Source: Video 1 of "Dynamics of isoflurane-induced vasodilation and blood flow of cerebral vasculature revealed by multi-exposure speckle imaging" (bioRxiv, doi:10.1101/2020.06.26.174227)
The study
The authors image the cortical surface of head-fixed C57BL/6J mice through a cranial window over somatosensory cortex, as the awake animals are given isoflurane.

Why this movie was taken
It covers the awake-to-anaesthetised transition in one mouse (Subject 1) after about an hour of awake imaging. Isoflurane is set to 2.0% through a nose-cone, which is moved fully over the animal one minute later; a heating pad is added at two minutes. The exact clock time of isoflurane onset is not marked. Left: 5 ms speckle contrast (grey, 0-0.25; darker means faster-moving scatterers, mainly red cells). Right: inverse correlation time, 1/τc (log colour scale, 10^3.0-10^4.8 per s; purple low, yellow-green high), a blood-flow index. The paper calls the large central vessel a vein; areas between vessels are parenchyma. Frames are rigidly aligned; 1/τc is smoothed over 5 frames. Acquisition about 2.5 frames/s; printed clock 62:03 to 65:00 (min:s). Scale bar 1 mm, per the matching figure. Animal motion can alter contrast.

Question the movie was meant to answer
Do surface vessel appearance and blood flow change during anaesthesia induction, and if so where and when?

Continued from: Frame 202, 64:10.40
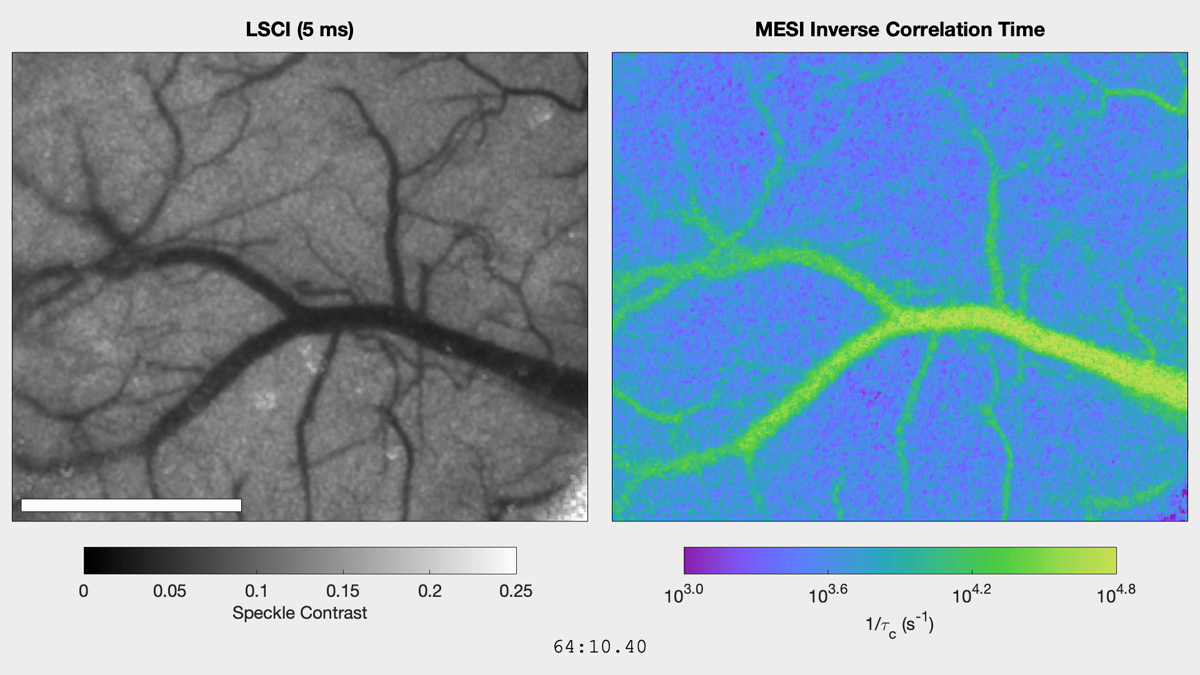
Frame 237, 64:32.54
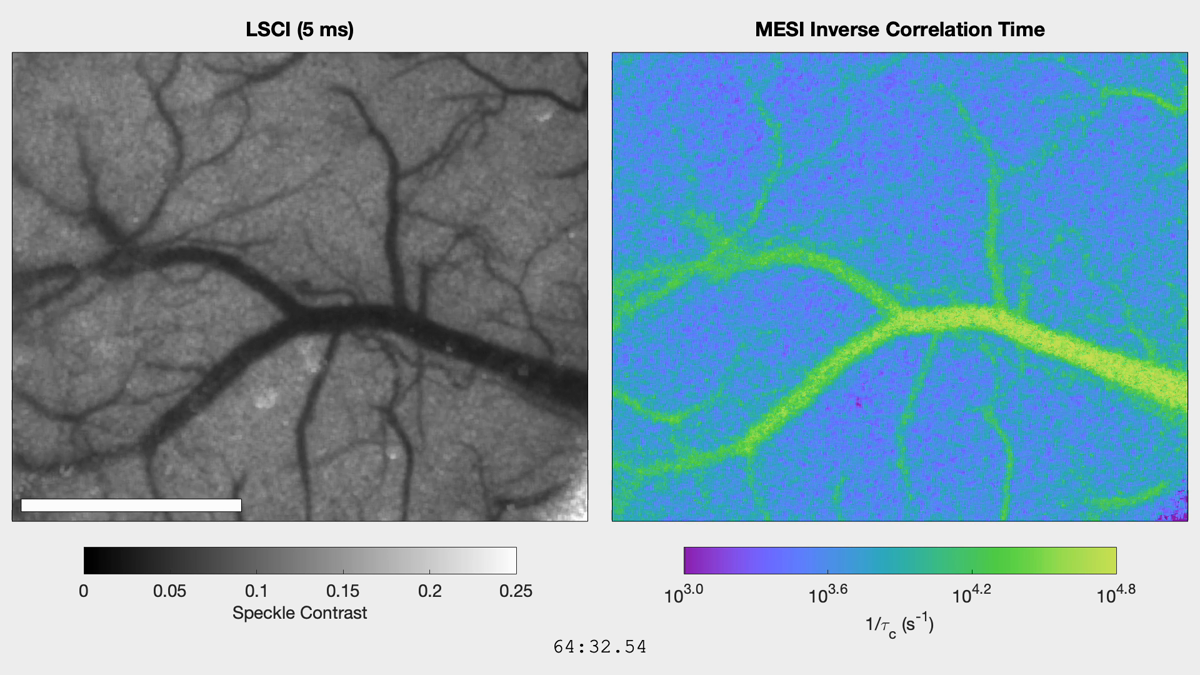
The cortical circulation has largely plateaued at its raised flow. Red cells in the central vein keep draining near 10^4.6 per s, both large tributaries stay fast, and the parenchyma holds near 10^3.55-10^3.6. Well over a minute of raised venous outflow makes brief arousal an unlikely sole cause and fits a sustained fall in upstream resistance, probably from isoflurane relaxing arteriolar smooth muscle.

The vessels stay wide. The branch below the vein is about 18% wider than in the first minute, the lower tributary about 11% and the central vein about 7%. The looping vessel beside the venous junction holds its extra width rather than gaining more, and where small branches converge on the upper tributary the vessel zone is slightly broader. Because flow hardly changes now, this width is not simply tracking red-cell speed; vessel walls are probably settling into a new, looser state.

In the last four seconds tissue 1/τc rises a little and speckle contrast falls by about 2%, while branches below the vein hold their speed and so stand out less. A change this small could be breathing, movement or a slight capillary gain.

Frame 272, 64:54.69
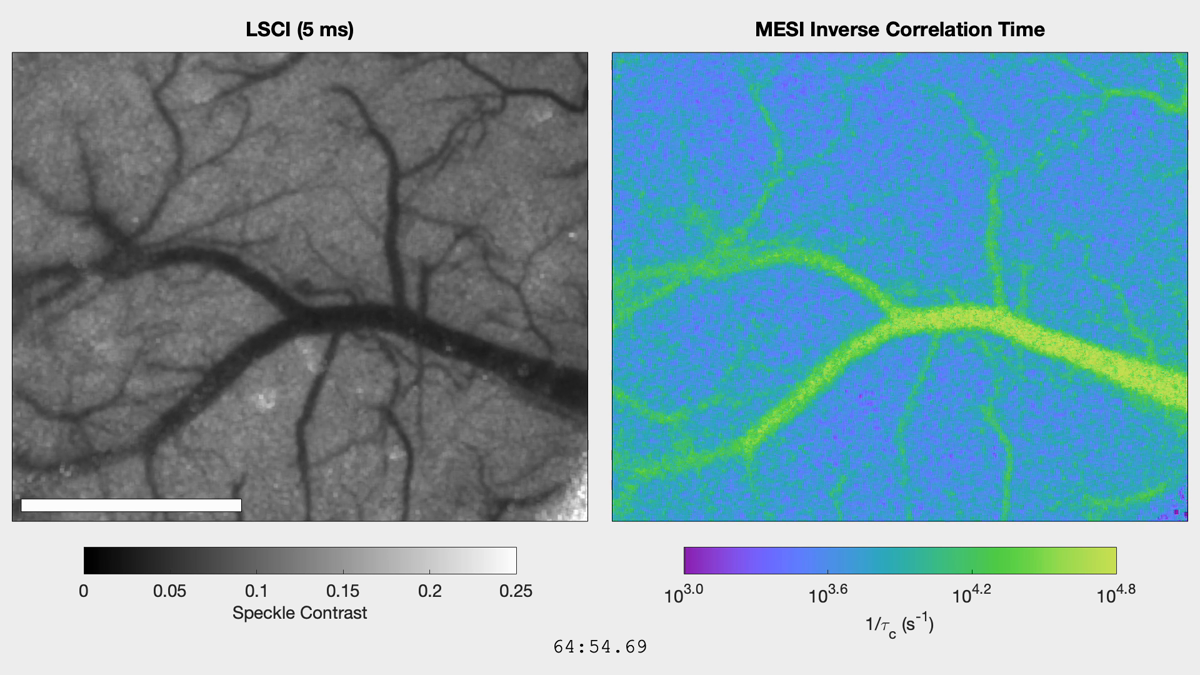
The cortical circulation stays on its raised plateau: the central vein still drains near 10^4.6 per s, and its width keeps creeping up, now about 10% above the first minute. The lower tributary is about 14% wider and the finer branches joining the vein about 17-23% wider. The broader zone where branches converge on the upper tributary persists too. Slow widening at nearly constant red-cell speed means the vessels carry more blood than the flow index alone suggests.

The late tissue rise in the last note had reversed by 64:36. Tissue 1/τc then climbs, dips slightly near 64:47, and peaks around 10^3.7 at 64:54 before easing. The 5 ms speckle contrast does not fall in step with these swings, and the vein does not speed up with them, so they probably reflect movement or a changing breathing pattern rather than capillary flow. Fine branches gain less than the tissue around them and so fade when it brightens, without actually slowing.

Sustained drainage with progressive widening fits vessel relaxation, probably under isoflurane; carbon dioxide retained as breathing slows could add to it.

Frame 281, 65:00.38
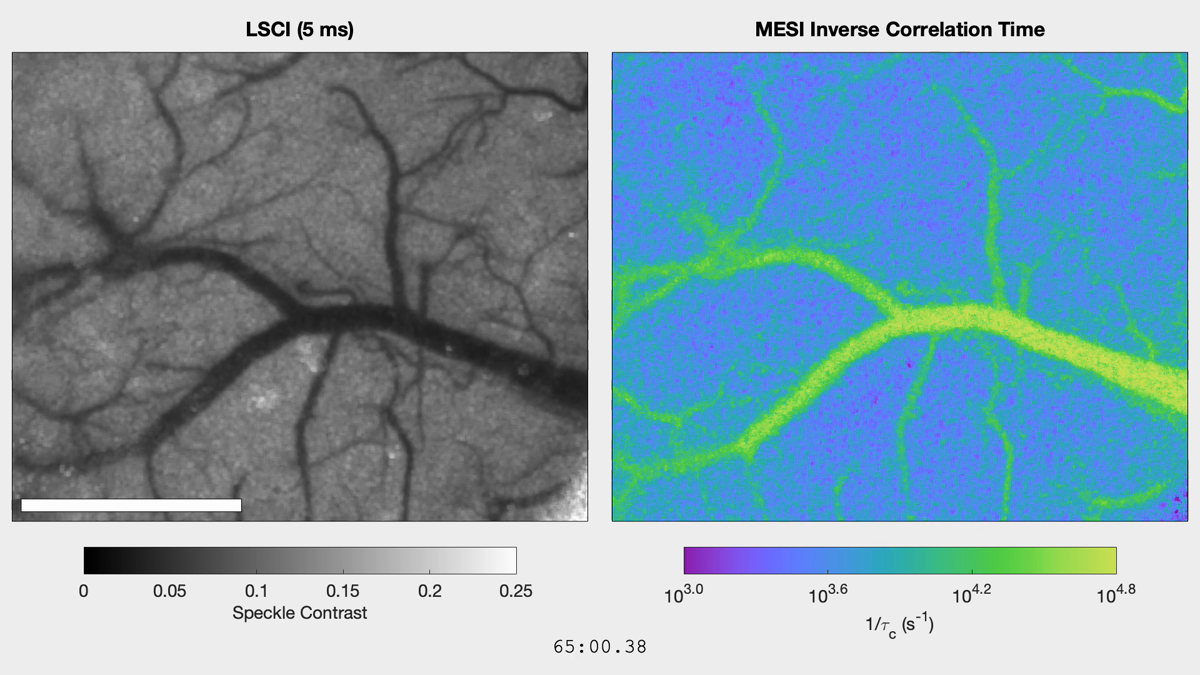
The cortical circulation ends the movie with its fastest venous drainage in the tributaries, while parenchymal 1/τc makes another brief swing, down until about 64:58 and then back to about 10^3.6 per s. Red cells speed up in both tributaries to a similar degree. The central vein stays near 10^4.6-10^4.7; about a tenth of its downstream portion now sits at the top of the scale, so a little further acceleration there could be hidden.

The tissue swing again lacks support from speckle contrast, which falls and recovers with 1/τc instead of against it, so movement or breathing remains the likelier reading. The vessels keep their extra width: about 11% in the central vein, 16% in the lower tributary, 5% in the upper one and 14-21% in the branches joining the vein. The looping vessel beside the venous junction remains dark and broader.

Overall, flow rises abruptly from about 63:00, mostly keeps that gain, climbs again until about 63:35 and then plateaus, while vessels widen progressively from about 63:15. Raised flow with gradual widening fits isoflurane relaxing vessel walls, arterioles first in principle. Carbon dioxide or blood pressure could contribute, and without identified arterioles or a marked onset that mechanism remains an inference.

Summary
Arterioles set inflow to the somatosensory cortex, capillaries perfuse the parenchyma, and two tributaries drain into a central vein. From 62:03 to about 62:59 this circuit held its resting state: parenchymal 1/τc stayed near 10^3.2 per s and the vein near 10^4.1-10^4.2. Flow then rose abruptly across the field from about 63:00, with a slight shift of the tissue. Movement or arousal probably added to this surge, but only a small part reversed near 63:06-63:09. Flow climbed again until about 63:35 and then plateaued, the vein near 10^4.6 and parenchyma near 10^3.5-10^3.7. Surface vessels widened more slowly, from about 63:15 onward, fine branches first and the large veins after them. Isoflurane is known from other work to dilate cortical arterioles (PMC11568297) and raise flow over about four minutes (PMC10030663), which would lower resistance and speed the whole circuit. That is the likeliest cause of the sustained change, but carbon dioxide, blood pressure and movement could contribute.

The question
The movie shows that both change. Flow: from the first minute to the last half-minute 1/τc rises roughly 2.5- to 3-fold in the vein, tributaries, most branches and parenchyma, starting near 63:00. Appearance: fine vessels become more distinct, and widths in speckle contrast grow by about 10% in the central vein (roughly 104 to 115 µm), 14% in the lower tributary, 5% in the upper one and 14-21% in branches joining the vein; thin, winding vessels appear about a quarter wider. The surge raised flow without widening and vessel edges stay equally sharp, so faster flow or blur alone is unlikely to explain this, though the upper tributary's change is close to what faster flow could mimic. Unmarked isoflurane onset prevents a delay being measured, and one animal without a sham induction cannot isolate the drug's effect.

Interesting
1. The abrupt rise at 63:00 comes with a shift of parts of the cortex by up to about 7 µm relative to one another, and some displacement remains at the end. Nose-cone handling, posture or swelling with blood volume could cause it. I am fairly sure of the shift, unsure of the cause. Sham nose-cone movement with depth imaging would test this.

2. After about 64:00, parenchymal 1/τc swings repeatedly without the fall in 5 ms contrast that faster flow should give, and the central vein tends to read slower when tissue reads higher. Breathing or movement probably alters the fit; shifting capillary flow is less likely. Confidence is moderate. Simultaneous respiration and motion recording, with two-photon red-cell tracking, could separate them.

3. Vessels go on widening after red-cell speed has plateaued, veins included. Volume flow may therefore rise more than 1/τc shows; a 10% wider vein has about 20% more cross-section. Vein walls may relax or fill passively. Confidence is moderate for the widening, low for the cause. Labelled arterioles and plasma-dye calibre measurements over repeated inductions would test it.

